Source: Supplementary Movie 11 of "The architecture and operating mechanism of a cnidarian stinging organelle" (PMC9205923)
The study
The authors use live and super-resolution imaging, 3D electron microscopy and gene knockdown in the sea anemone Nematostella vectensis to study how nematocysts work. A nematocyst is a pressurised capsule, made inside a stinging cell, that holds a coiled thread. The thread has a short, stiff shaft of three filaments and a long thin tubule bearing barbs, and it is known to turn inside out (evert) when fired.

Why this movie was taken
It is one of several high-speed recordings of discharge in living primary polyps, here of a short basitrichous isorhiza. In these live experiments the animals were labelled with the fluorescent dye TRITC, which is incorporated into the capsule contents and thread but leaves the thread wall unlabelled. Discharge was triggered by adding acetic acid to the medium. Imaging was by spinning disc confocal, 100x objective. Single grayscale panel; 14 frames, printed clock 0 to 65 ms, about 5 ms apart; scale bar 5 µm. The red arrowhead and small red arrow are not explained in the legend.

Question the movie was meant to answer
How do the shaft and tubule of a single thread move and change shape over time during discharge?

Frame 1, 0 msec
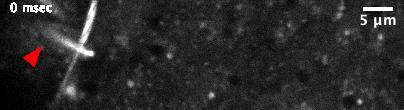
A nematocyst is a single-use secretory organelle: a stinging cell builds a tough capsule, packs it with matrix and a coiled thread, and holds it under high osmotic pressure. In other work, a trigger opens the capsule's apical end, and the stored pressure, together with energy stored in its stretched wall, drives the thread out. The compressed three-filament shaft leads and punctures, then everts, and the long tubule passes through it, turning inside out at its advancing tip. This recording, after acetic acid triggering, asks how shaft and tubule move and reshape in one short basitrichous isorhiza. TRITC marks capsule contents and thread but not the thread wall, so it reports where the labelled material has travelled.

The nematocyst is probably still loaded. A straight, strongly labelled rod, roughly 9 µm long and fading toward the arrowhead, ends in a bright, blunt tip, and no thread yet lies ahead of it. In the authors' companion recording of another short basitrichous isorhiza, unfired capsules look the same and can sit unchanged for at least 10 ms before firing. The rod is therefore probably the shaft folded inside the capsule, with the bright tip at the capsule's apex. A first trace of emergence cannot be excluded from one frame. The long structure crossing it steps from a thick, bright part to a thin one, so it is probably the shaft and tubule of a thread fired earlier. The scattered puncta remain unidentified.

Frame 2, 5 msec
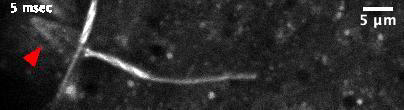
Within 5 ms the loaded nematocyst has fired, everting its shaft and sending tubule beyond it. A thick, strongly labelled segment about 11 µm long, probably the everted shaft, now extends from the capsule's end. A thinner, dimmer, gently curved segment about 18 µm long, probably everting tubule, continues past it. The tip therefore lies about 29 µm from the shaft's base, which means at least 5 to 6 µm/ms, and faster if firing began late in the interval. Tubule ahead of the shaft implies that the whole of shaft eversion fell between frames.

The bright oblique bands along the thick segment fit helically arranged shaft filaments, perhaps with labelled, still-inverted tubule feeding through the lumen. The bend at the junction suggests a stiff shaft giving way to a flexible tubule.

By the arrowhead, the bright rod has given way to a dim, elongated outline, probably the emptied capsule. Most of the lost brightness is probably the shaft itself, which has moved from inside the capsule to outside it, so the dimming does not measure how much matrix or pressure remains. Capsule pressure is the likely driver, though it is not measured here.

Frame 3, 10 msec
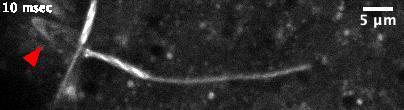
The tubule keeps everting while the shaft stays put. The tip has advanced about 9 µm in 5 ms, taking the tubule beyond the shaft to roughly 27 µm, while the thick segment keeps its length of about 11 µm, its angle and its banding. The tubule already laid down holds nearly the same path, so new length appears at the far end. That fits eversion: inverted tubule probably slides through the shaft and the everted tubule, then turns outward at the tip. Pushing the whole tubule forward from its base should have shifted the existing curve.

The advance has slowed to about 2 µm/ms, from at least 5 to 6 µm/ms in the first interval, which also included shaft release. Falling capsule pressure and rising friction along a longer lumen could both contribute, but movement out of the focal plane could hide some length. The tip's soft, fading end may reflect motion or defocus. The capsule remains a dim outline, so most of its loss of label came earlier, with the shaft's exit.

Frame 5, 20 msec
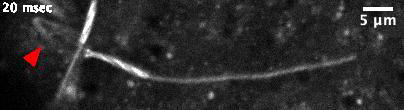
The tubule finishes a fast stretch of eversion and then almost stops. Its tip gains about 7.5 µm in the first 5 ms (roughly 1.5 µm/ms, slower again than before), but only a few tenths of a micrometre in the next 5 ms. The tubule beyond the shaft is now about 35 µm long. The older part still lies along nearly the same path and the shaft keeps its place and length, so growth again came from the far end, as tip eversion predicts.

The stall is more abrupt than the earlier slowing, and the authors describe this movie as showing arrested tubule eversion. The driving pressure may have dropped below what is needed to turn the wall outward, or the tip may have met resistance. Simple completion is less likely: basitrichous nematocysts of this species carry tubules of 90 to 110 µm (PMC3145756), about twice the roughly 46 µm thread seen here, although that figure does not separate short from long forms. Growth out of focus could hide some length. Label persists in the shaft and along the tubule, so the lumen probably still holds uneverted tubule, perhaps with capsule contents.

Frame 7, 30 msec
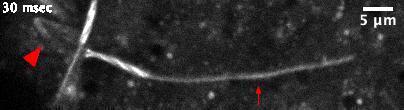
Eversion has stopped in the plane of focus, yet material inside the tubule begins to move toward the tip. Over 10 ms the visible tip gains nothing and even draws back by a few tenths of a micrometre, which defocus could explain, and the shaft and the tubule's curve hold still.

Inside this fixed outline, a short stretch of tubule becomes about a third brighter than it was at 20 ms, and its peak shifts from about 15 to 18 µm beyond the shaft between 25 and 30 ms (roughly 0.7 µm/ms). The authors' small arrow sits at that peak in both frames. Because TRITC marks what is inside the wall, the stretch is extra labelled material travelling along the lumen. The authors describe the movie as showing uneverted tubule moving forward inside the everted part, and a moving slug of capsule contents is the main alternative.

If it is uneverted tubule, taut sliding would push the tip forward at about half that speed. The tip has not moved, so the uneverted tubule is probably slackening and bunching up behind a stalled fold, so that transport continues without eversion. The small bright projection about 5 µm behind the tip coincides with a punctum that was there before the thread arrived, so it is probably not a barb.

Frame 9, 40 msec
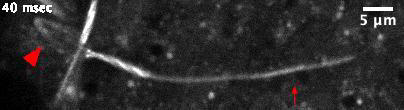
Labelled material keeps travelling and gathering inside a thread whose outer form is static. The shaft keeps its roughly 11 µm length, the tubule keeps its curve, and the visible tip stays about 35 µm beyond the shaft, varying only by a few tenths of a micrometre.

The brighter stretch moves with the authors' arrow, which goes from about 18 to 24 µm beyond the shaft at 0.6 µm/ms, close to its earlier speed. The stretch is strongest just behind the arrow, where the tubule is now about half again as bright as at 20 ms, while tubule well ahead of the arrow has hardly changed. Farther back, about 7 to 15 µm beyond the shaft, the signal has fallen by up to a quarter. Material is therefore leaving the middle of the tubule and collecting farther out.

This fits uneverted tubule that is still being driven forward and bunches or folds because it cannot turn out at the tip. It would explain why the roughly 3 µm of new everted length expected from free sliding is missing, without requiring hidden eversion out of focus. A slug of capsule contents would look similar at this resolution. The shaft remains strongly labelled, so it has not emptied of label.

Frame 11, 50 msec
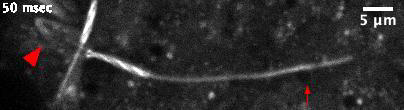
The forward movement inside the tubule slows, and the gathered material packs up short of the tip while the outer thread stays fixed. The authors' arrow moves only from about 24 to 26.5 µm beyond the shaft in 10 ms, roughly 0.2 µm/ms against 0.6 before, with the larger part in the first half.

The TRITC signal shows the same slowing by itself. The front of the bright stretch advances about 2.5 µm in the 10 ms, while its rear reaches about 22 µm beyond the shaft by 45 ms and stays there. The tubule within it is about half again as bright as before the movement began. A front that creeps on while the rear stands still suggests uneverted tubule or contents accumulating against a resistance, with driving pressure probably falling as well.

The visible tip adds no length and if anything lies slightly farther back, so arrested eversion remains the simpler reading, although out-of-focus growth is not excluded. The shaft keeps its length, angle and label, consistent with a stable conduit after eversion.

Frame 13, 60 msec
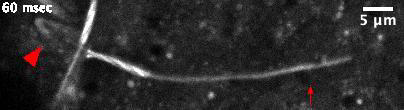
The discharge is close to standstill, with only a slow creep left inside the tubule. The authors' arrow does not move for 5 ms and then advances only about 0.5 µm, to about 27 µm beyond the shaft, averaging 0.05 µm/ms against 0.2 before. The rear and peak of the bright stretch stay where they were, while its front gains a little over half a micrometre and the dim gap ahead of it partly fills. Material is therefore still edging toward the tip, but very slowly, probably because capsule pressure is almost spent or the bunched material is jammed.

The visible tip does not advance. This no longer tests whether sliding feeds eversion, because half a micrometre of inverted tubule would add only about 0.25 µm.

The shaft is unchanged, and its forked base fits a hollow, flared connection toward the capsule.

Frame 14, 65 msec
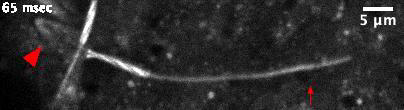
The discharge has come to rest: shaft, tubule and capsule show no change beyond flicker over these 5 ms, and the authors' arrow stays about 27 µm beyond the shaft. The bright stretch of labelled material is also in place, so whatever was moving has stopped or become too slow to resolve, as expected if capsule pressure is spent or the material is jammed.

Across the movie, the visible thread reached nearly its full length, about 11 µm of shaft plus 35 µm of tubule, by 15 ms. From 25 ms, labelled material then moved forward inside the stationary tubule, gathered between about 22 and 28 µm beyond the shaft, and slowed over roughly 35 ms. Eversion that stalls while uneverted tubule is still driven forward would explain both phases. The tubule probably did not evert completely, though growth out of focus cannot be ruled out. The visible tip ends somewhat under a micrometre behind its farthest point, from slight relaxation or defocus.

TRITC signal persists along the shaft and tubule. Because the thread wall is unlabelled, this suggests that labelled material remains inside. The capsule stays a dim outline, showing no sign of refilling, as expected for a single-use organelle.

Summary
A nematocyst stores pressure in a capsule and spends it once, driving out a thread that turns inside out. At 0 ms a TRITC-labelled rod, probably the shaft still folded in its loaded capsule, shows no thread ahead of it. By 5 ms the capsule is a dim outline, and an everted shaft of about 11 µm carries about 18 µm of tubule beyond it. The tubule reaches about 27 µm at 10 ms and 35 µm at 15 ms, then its tip stalls. The older tubule keeps its path while length is added at the far end, as expected if inverted tubule slides through the lumen and everts at the tip. From 25 ms a brighter stretch, marked by the authors' arrow, travels inside the stationary tubule at 0.6–0.7 µm/ms. It slows after 40 ms and comes nearly to rest by 60 ms, packed between about 22 and 28 µm beyond the shaft. This is probably uneverted tubule still driven forward although eversion has been arrested. Shaft and tubule remain labelled at 65 ms.

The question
The movie answers it largely for the tubule. At 5, 10 and 15 ms the tubule elongates from its far end while the shaft keeps its length, angle and banding, and the advance slows from at least 5 to 6 µm/ms (including shaft release) to about 1.5 before stalling by 20 ms. From 25 to 65 ms the TRITC signal itself, as well as the arrow, shows material moving forward inside a tubule that no longer lengthens. This supports the authors' description of arrested eversion with uneverted tubule advancing inside the everted part. Shaft eversion is not resolved, because it falls between 0 and 5 ms. The unlabelled wall and single focal plane leave the inside-out turning, and the identity of the moving material, inferred.

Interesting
First, transport and eversion come apart. The arrow advances about 12 µm after the tip stalls, where taut sliding should have added about 6 µm at the tip. Instead the tubule behind the arrow brightens by about half, and tubule farther back dims by up to a quarter. Uneverted tubule probably bunches behind a stalled fold, so it seems to be pushed from the capsule side and not only pulled by eversion at the tip. I am confident of the movement and accumulation, and moderately confident of the cause, since a slug of capsule contents could look similar. Fast volumetric imaging with separate wall and content labels would decide.

Second, the bunched material gains more signal than the nearby tubule loses, so some label probably still enters from the shaft or capsule after the tip has stopped. The capsule may therefore keep some drive when eversion fails, which would point to resistance at the tip as well as falling pressure. Confidence is low to moderate, because small focus changes alter brightness. Measuring capsule volume during the stall would test this.

Third, the shaft keeps bright oblique bands to 65 ms. Labelled material may stay trapped between helical filaments, stiffening the conduit. The persistence is clear, the interpretation speculative. Super-resolution imaging of discharged threads, with filament-component knockdown, could test it.

